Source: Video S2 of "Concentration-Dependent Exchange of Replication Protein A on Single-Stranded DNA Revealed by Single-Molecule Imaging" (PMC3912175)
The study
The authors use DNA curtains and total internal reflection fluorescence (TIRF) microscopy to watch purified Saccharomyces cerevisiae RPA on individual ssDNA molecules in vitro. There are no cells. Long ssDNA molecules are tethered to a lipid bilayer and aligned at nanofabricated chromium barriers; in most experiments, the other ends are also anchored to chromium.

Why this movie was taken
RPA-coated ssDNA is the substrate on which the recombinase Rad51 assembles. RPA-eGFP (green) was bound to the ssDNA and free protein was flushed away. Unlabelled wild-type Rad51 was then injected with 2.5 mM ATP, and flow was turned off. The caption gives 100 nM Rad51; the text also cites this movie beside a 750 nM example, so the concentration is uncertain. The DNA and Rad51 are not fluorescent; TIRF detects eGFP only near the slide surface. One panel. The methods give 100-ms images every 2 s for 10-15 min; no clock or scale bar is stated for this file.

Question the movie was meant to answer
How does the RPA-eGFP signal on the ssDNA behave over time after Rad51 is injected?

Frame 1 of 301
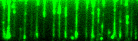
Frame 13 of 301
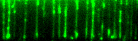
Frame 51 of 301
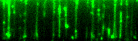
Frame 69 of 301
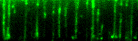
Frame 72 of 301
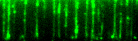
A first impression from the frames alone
RPA loss seems to speed up in mid-movie and then slow, unlike simple bleaching. From the strand means in the notes (about 0.75 at frame 69, 0.5-0.6 at 115, 0.4 at 153, 0.25 at 191, 0.15 at 229, 0.125 at 267, under 0.1 at 301), the fraction of remaining signal lost per frame is about two to three times higher between frames 115 and 229 than before frame 69, then falls. Constant-rate bleaching would give a constant fraction, and mixed fluorophores would slow down, not speed up. Acceleration is what slow Rad51 nucleation followed by growth would give, as would delayed arrival of Rad51. The late slowing would be a resistant RPA fraction. This is inference: early saturation hides the first losses and a clipped black level exaggerates later ones, and both bias toward an apparent acceleration.

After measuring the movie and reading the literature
RPA loss starts slowly, then speeds up
In one movie, after Rad51 is added, 13 of 14 DNA strands lose their RPA glow faster in frames 60-120 than in frames 12-60; why is untested, and the claimed slow-down at the end cannot be trusted because the picture is clipped to black.

The question is whether RPA leaves ssDNA at a constant fractional rate once Rad51 is present, or hesitates first. Hesitation could mean a slow step, such as forming a Rad51 nucleus between RPA molecules. The tests that would decide this, a dose series, raw traces and a matched no-Rad51 movie, cannot be run here.

What is seen is a speed-up. In frames where few pixels are clipped, 13 of 14 strands fade faster after frame 60 than before; a simulated clipped exponential gives 4-11 and a simulated lag 10-14. The mean goes from 0.12 to 0.87% per frame, and background taken beside the strands gives the same answer. The early rate is near bleaching in the paper's control (by eye).

Several results speak against a clean lag. The export is clipped, and clipping alone mimics much of the full-range curve. The first 12 frames fall faster and were left out; including them roughly halves the curvature. Unsaturated strands alone are marginal, only 3 of 14 strands are individually significant, a bump near frames 50-65 sharpens the break, and one censored full-range fit shows no acceleration. Immobile spots give a mixed control. The late slow-down is not established: 34-69% of strand pixels are black by then.

Is signal loss RPA loss? Partly. Rad51 lengthens DNA, which then wanders out of the thin lit layer. Flicker rises as predicted, but not in Rad51-free Video S1, and dim frames fade faster than bright ones. Yet the bright-frame envelope, the best proxy for RPA content, also accelerates from 0.24 to 0.96% per frame.

I favour a bleaching-dominated start, then Rad51-driven clearance plus extension. Nucleation, cooperative growth and late arrival of Rad51 remain untested alternatives.

The passages read do not discuss a lag, and the fits are single exponentials. Fig. 2C shows, by eye, shoulders those fits miss at 250 and 750 nM, but not clearly at the doses between or at 2000 nM, so it does not establish a dose trend. Video S2 fades far more than the plotted 100 nM curve, so the caption's concentration is doubtful.

Nucleation-limited recombinase assembly is well known: RecA on SSB shows explicit delays, nematode RAD-51 nuclei have been watched growing, and yeast Rad51 is thought to need an 18-nt gap. What remains new is small: one measured speed-up, worth refitting in the original traces.

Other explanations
(1) Extension or tether release moving strands out of the evanescent field: about 25% as main cause, probably contributory. For: p25 falls faster than p90 (1.82 vs 1.05 %/frame); flicker CV rises from 0.33-0.39 to 0.56 by about frame 130 (5 clean strands); abrupt tether-like changes in 4 strands. Against: p90 also accelerates; 7 other strands go 0.38 to 1.00 %/frame.
(2) Display clipping: about 15-20% as main cause. For: a check, the censored near-background fit, marginal unsaturated strands. Against: counts and curvature against the null.
(3) Late or uneven Rad51 arrival with flow off: about 15%. Fig. 2C's 2000 nM curve falls from time 0, but that is another injection. Not excluded.
(4) Illumination or focus step: under 5%. Background does not step near frame 60-70, and flicker is uncorrelated between strands (r 0.003); spot (33,99), unsaturated, fades smoothly (0.44, 0.37). Spots (11,59) and (5,13) stay nearly level, but are partly saturated.
(5) Bleaching alone: disfavoured by the later rate.

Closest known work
Nearest: PMC3912175 (source, opened): the same experiment; Fig. 2C plots the decay with two visible shoulders but fits single exponentials. PMC7941204 (Belan 2021, passages opened): RPA-eGFP loss by nematode RAD-51 on trapped ssDNA, growing nuclei resolved, mean curves fitted by exponentials; other species and assay, no lag in the passages read. PMC5605508 (passages opened): explicit nucleation delay for RecA, longer on SSB-coated ssDNA (318 vs 86 s). PMC10313831 (passages opened): yeast Rad51 needs about six monomers (18 nt) to nucleate between RPAs. PMC10083600 and PMC7615647: abstracts only. Left as new: only a measured speed-up in one yeast Rad51 movie, which the passages read do not comment on.

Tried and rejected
Global brightness: mixes background and barrier glare. Full-range fits as proof: rejected after clipping simulations. Per-strand lag times: 24-136 frames, unphysical rates, and negative extra rates in J86 and K92. Synchronous step: a bump near frames 50-65 then broad falls, no single sharp event. Growing dark nuclei in kymographs: not resolved. Near-background objection: retested in the less-clipped window and it does not remove the effect, although the full-range version did. Immobile spots as bleaching control: mixed and partly saturated, so not decisive. Digitising Fig. 2C by script: no figure files in the sandbox.

